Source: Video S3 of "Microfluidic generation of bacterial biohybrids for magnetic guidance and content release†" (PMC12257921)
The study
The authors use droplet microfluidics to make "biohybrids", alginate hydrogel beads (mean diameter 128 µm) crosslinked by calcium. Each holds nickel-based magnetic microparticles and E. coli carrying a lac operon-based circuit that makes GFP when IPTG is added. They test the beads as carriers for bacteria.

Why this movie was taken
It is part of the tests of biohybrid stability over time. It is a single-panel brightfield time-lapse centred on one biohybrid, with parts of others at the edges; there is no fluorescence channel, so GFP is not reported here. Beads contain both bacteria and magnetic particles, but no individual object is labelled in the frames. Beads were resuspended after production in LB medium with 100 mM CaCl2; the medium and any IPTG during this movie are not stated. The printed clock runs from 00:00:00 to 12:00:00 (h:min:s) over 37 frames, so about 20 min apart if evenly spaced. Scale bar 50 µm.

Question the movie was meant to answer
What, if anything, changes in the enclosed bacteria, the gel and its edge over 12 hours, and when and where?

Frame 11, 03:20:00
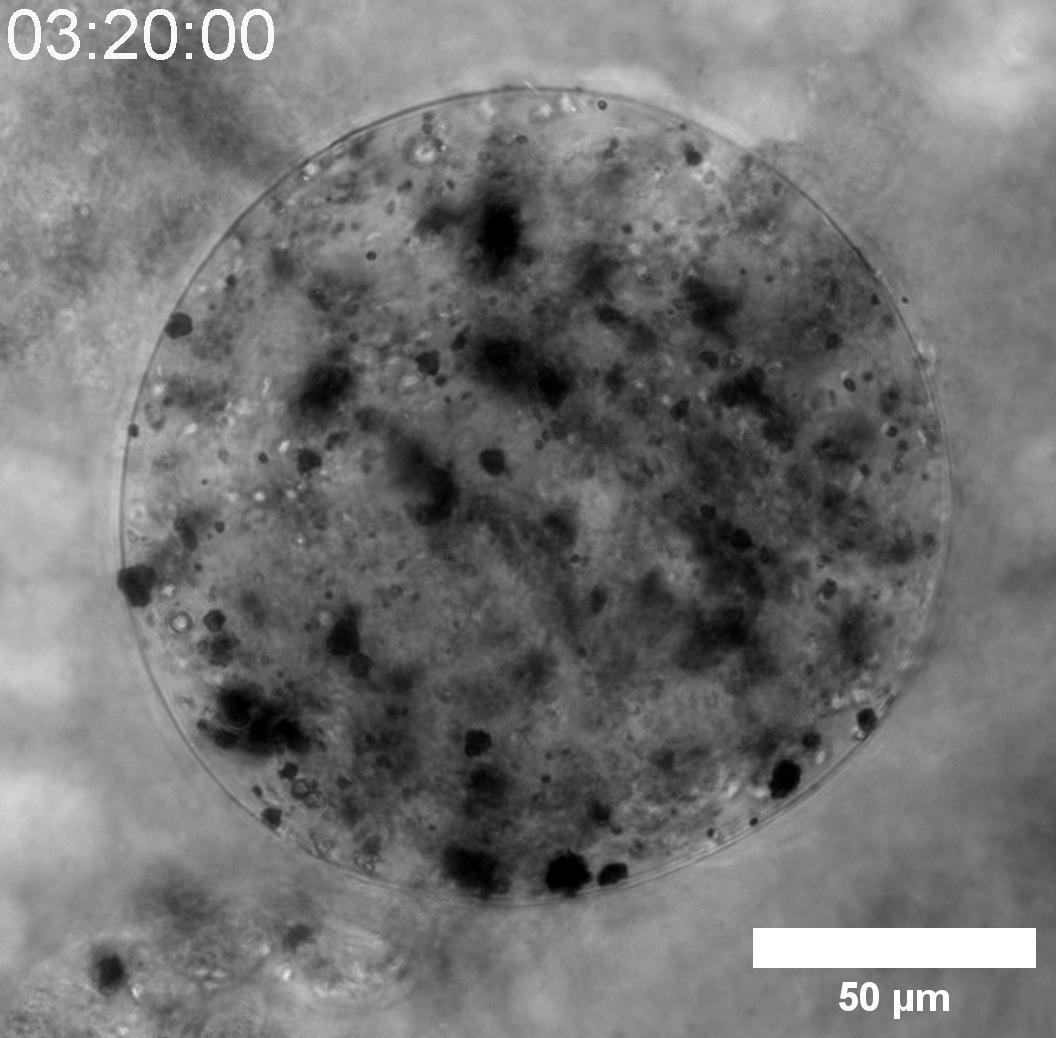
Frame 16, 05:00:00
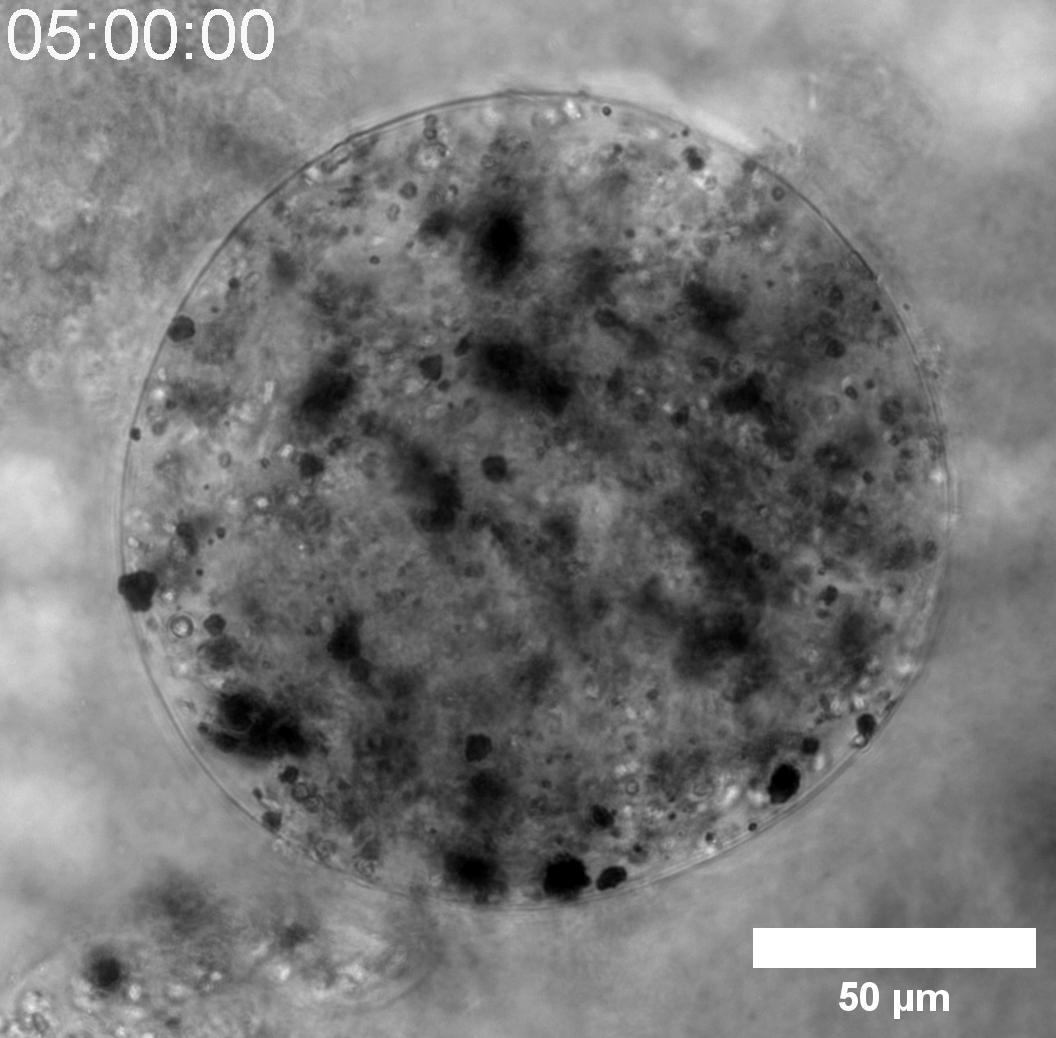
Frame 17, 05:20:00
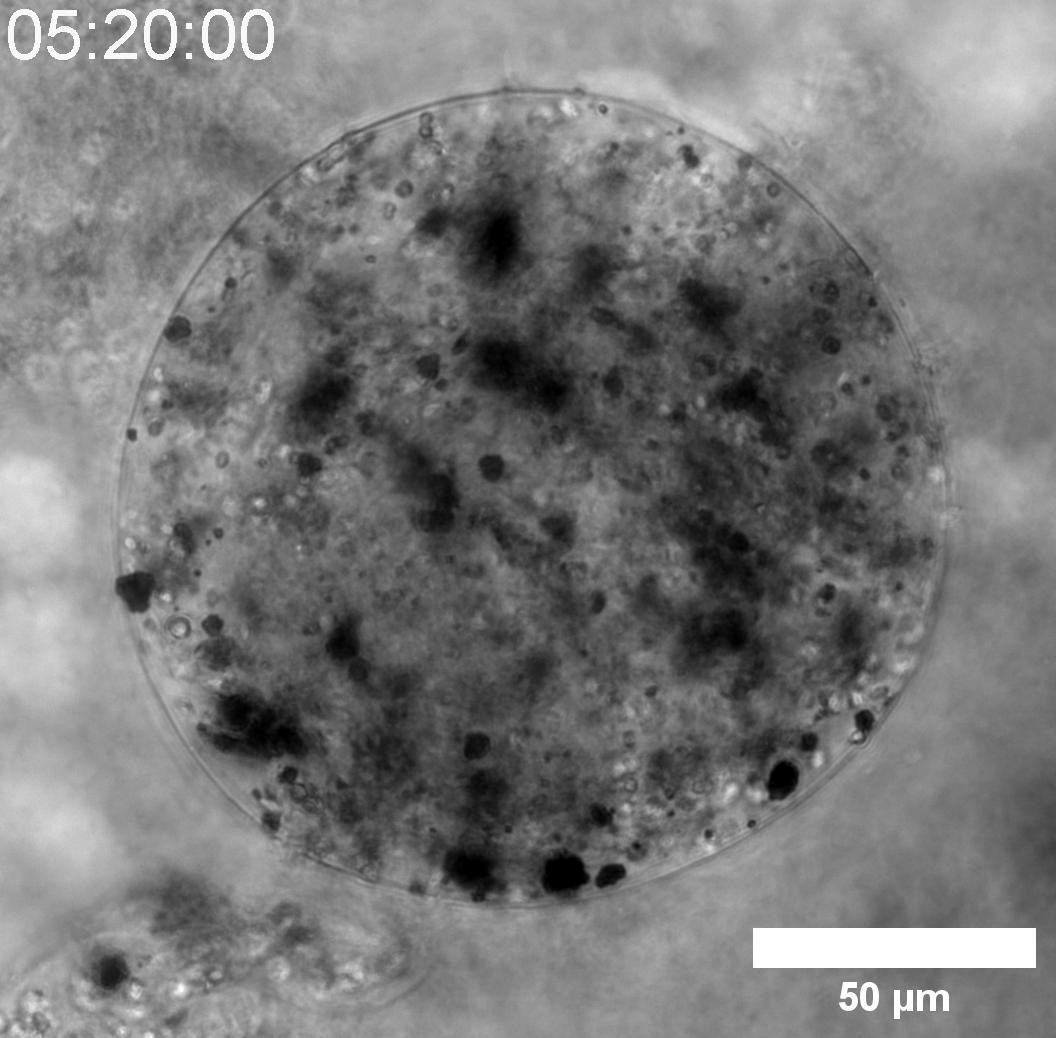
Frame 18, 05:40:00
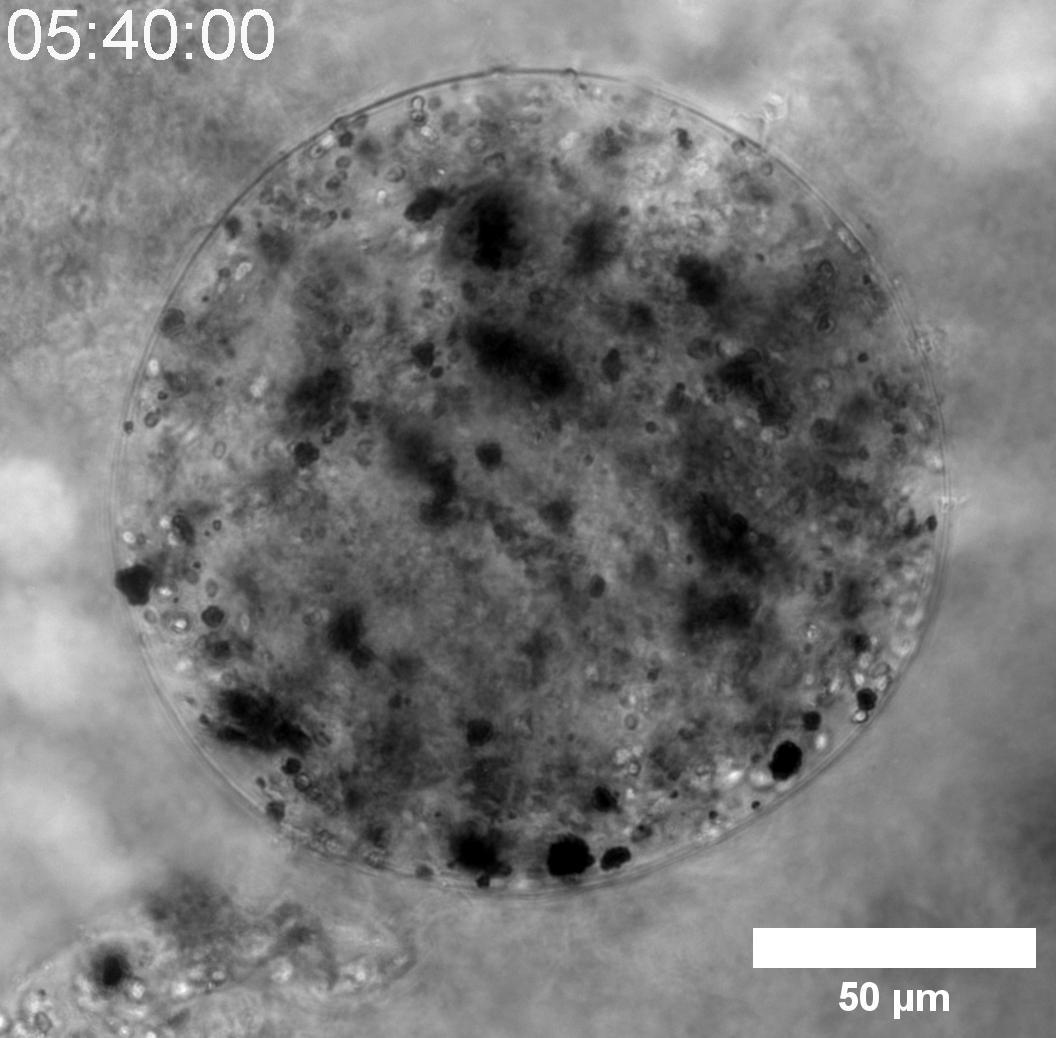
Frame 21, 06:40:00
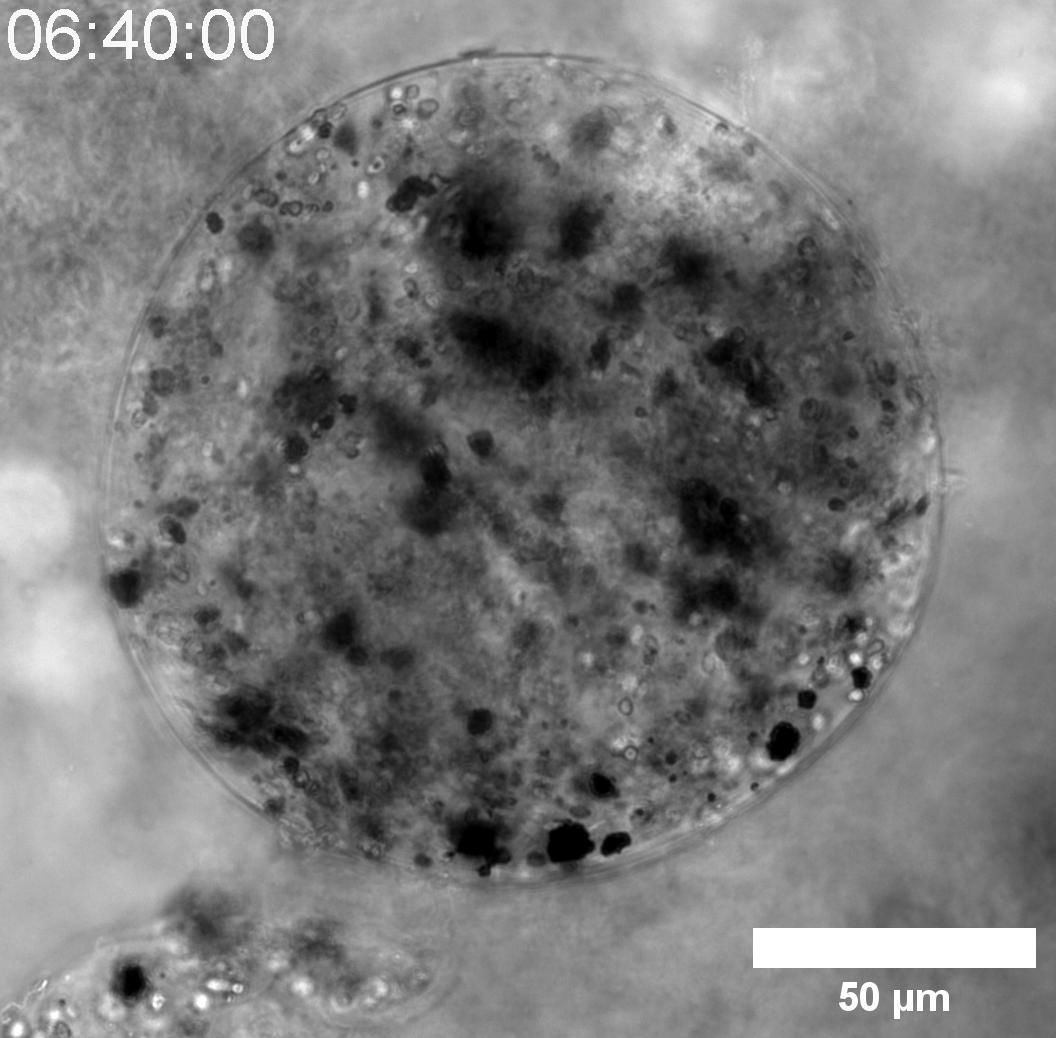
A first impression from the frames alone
Colonies seem to stop after only a few doublings, at the same time in two separate gels. Seen: bodies reach about 2-4 µm and then change little after about 07:00 in the rolling main bead and in the still neighbour. Established: an E. coli cell occupies roughly 1-2 µm³. Inference: a sphere 3 µm across holds about 14 µm³, so it fits only about ten cells, or three to four doublings. That is few for 12 h if the medium is rich and warm. Stopping together suggests a shared cause such as depleted medium, falling oxygen or low temperature, but similar gel stiffness in both beads would also stop colonies at a similar size.

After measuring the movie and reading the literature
Bacterial clumps in gel slow, not stop together
In one 12-hour film of bacteria in gel beads, three of nine measured clumps clearly grew more slowly after about nine hours, but a shared stop at seven hours in two beads was not shown, and focus changes limit what can be measured.

A shared stop at 07:00 failed its main test: 6 of 9 measured bodies still had enlarging cores between 07:00 and 09:20. Tests that would settle the cause (3D size, cell counts, fresh medium) cannot be run on this film.

What is seen is narrower. In the neighbouring gel, B2 and B3 enlarged to 2.79 and 2.51 µm by 09:20 and were then flat, while B1 went on from 2.57 to 2.85 µm. B4 and B5 gave no usable trend. In the main bead M9 slowed, M7 did not, and M5 and M6 were nearly flat late. So 3 of 9 clearly slowed and 3 of 9 were still apparently growing after 09:20. The method can see growth: B1 rose from 1.57 to 2.25 µm between frames 12 and 20.

Focus limits all of this. Large particles kept their size, but a small particle in the rolling bead seemed to grow at 0.26 doublings per hour through defocus, as fast as M7 or M9 late on. Against my reading, the outer rings of B1 and B2 changed little after 07:00, which fits the first reader's impression that the neighbour's bodies barely changed.

Synchrony is not shown. Both beads shift between frames 17 and 21, at the largest changes in the film, after which bodies are clearer and look constant. Texture levels off at 06:55 or 08:15 in the neighbour and 09:10 or 09:35 in the main bead, depending on the proxy. The 06:55 value agrees with the claim; the others do not.

The cell count is uncertain. A half-maximum core is a lensing spot, while rings lie near 5 µm. If rings mark colony edges, which is untested, the volume is some 65 µm3, about 30-60 cells, or five to six doublings rather than three to four.

Few doublings would be unsurprising from gels loaded at OD 0.76 (inference). The nearest opened paper finds E. coli in agarose beads slowing at 10-12 h, with smaller colonies at higher inoculum (PMC10058504). In Pluronic gels size increases minimally beyond 6 h (PMC9189655). Bodies near 12 µm in the authors' Fig. S7, in another bead with IPTG, weaken a universal mechanical ceiling.

The paper reports growth in this bead (Fig. S8) but no sizes and no slow-down. Depletion, oxygen, stiffness and temperature remain untested. I rate this a weak, ordinary case of known behaviour.

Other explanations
1) No measurable plateau; apparent sizes are set by focus and lensing. About 25%. For: defocus alone gives Psm +0.26/h; cores saturate; outer rings barely change while cores do. Against: neighbour focus is steady after f22 and B2 and B3 change slope there; large particles stay near constant.
2) Gel stiffness sets the final size. About 12%. For: stiffness limits E. coli colony size in Pluronic gels (PMC9189655); constant rings near 5 µm. Against: the authors' Fig. S7 has GFP-bright bodies of up to about 12 µm by eye at 18 h. That bead is different, smaller and had IPTG, so it argues only against a universal ceiling near 3 µm.
3) Bodies are particles, droplets or voids. About 5%. For: S3 has no fluorescence; a few ringed objects are already present in frame 1. Against: the tracked bright bodies appear and enlarge, and similar bodies in Fig. S7 coincide with GFP.
4) Low temperature or light damage. About 3%; untested, time-lapse temperature not found in the supplement.

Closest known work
Nearest: PMC10058504 (opened, passages). E. coli colonies in agarose microbeads: exponential at 4-10 h, slowing at 10-12 h, stationary at about 12 h, final size inversely proportional to inoculum through limited resources. Same: bead-confined E. coli slowing over hours. Differs: agarose, low inoculum, fluorescence over many beads.
PMC9189655 (opened, passages). E. coli in Pluronic gels: 'Beyond 6 h, the colony size increased minimally'; mean volumes 213-472 µm3 by crosslinking. Differs: polymer, larger colonies, stiffness varied.
PMC12152833 (opened, passages). E. coli Nissle in Pluronic gels: lag 2-4 h, exponential for 6-10 h, stationary near 12 h, most likely nutrient exhaustion; stiffness affects colony size.
PMC7061548 (not opened; search abstract only). Lactococcus in alginate microgels.
Left as new: at most the timing in calcium-alginate beads at high inoculum, from 3 of 9 bodies in one movie. Only five searches were made.

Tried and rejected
Image gradient and contrast as growth proxies: mix growth with focus; the four breakpoints range from 06:55 to 09:35. My first draft put the neighbour's break at 06:20 by eye; the fit gives 06:55 and I have corrected it. Dark-ring fits: spread 1-1.7 µm for M11 and M12, not used; ring sizes for M2, M8, M9 and M10 mostly rise but with rolling, not used as growth. Kymographs: B1 core widens, B2 is nearly constant. M6 before f18 gave unstable values. GFP spot width in S2: about 2 µm throughout, ends at 4 h. One script failed on array shape and was rerun.

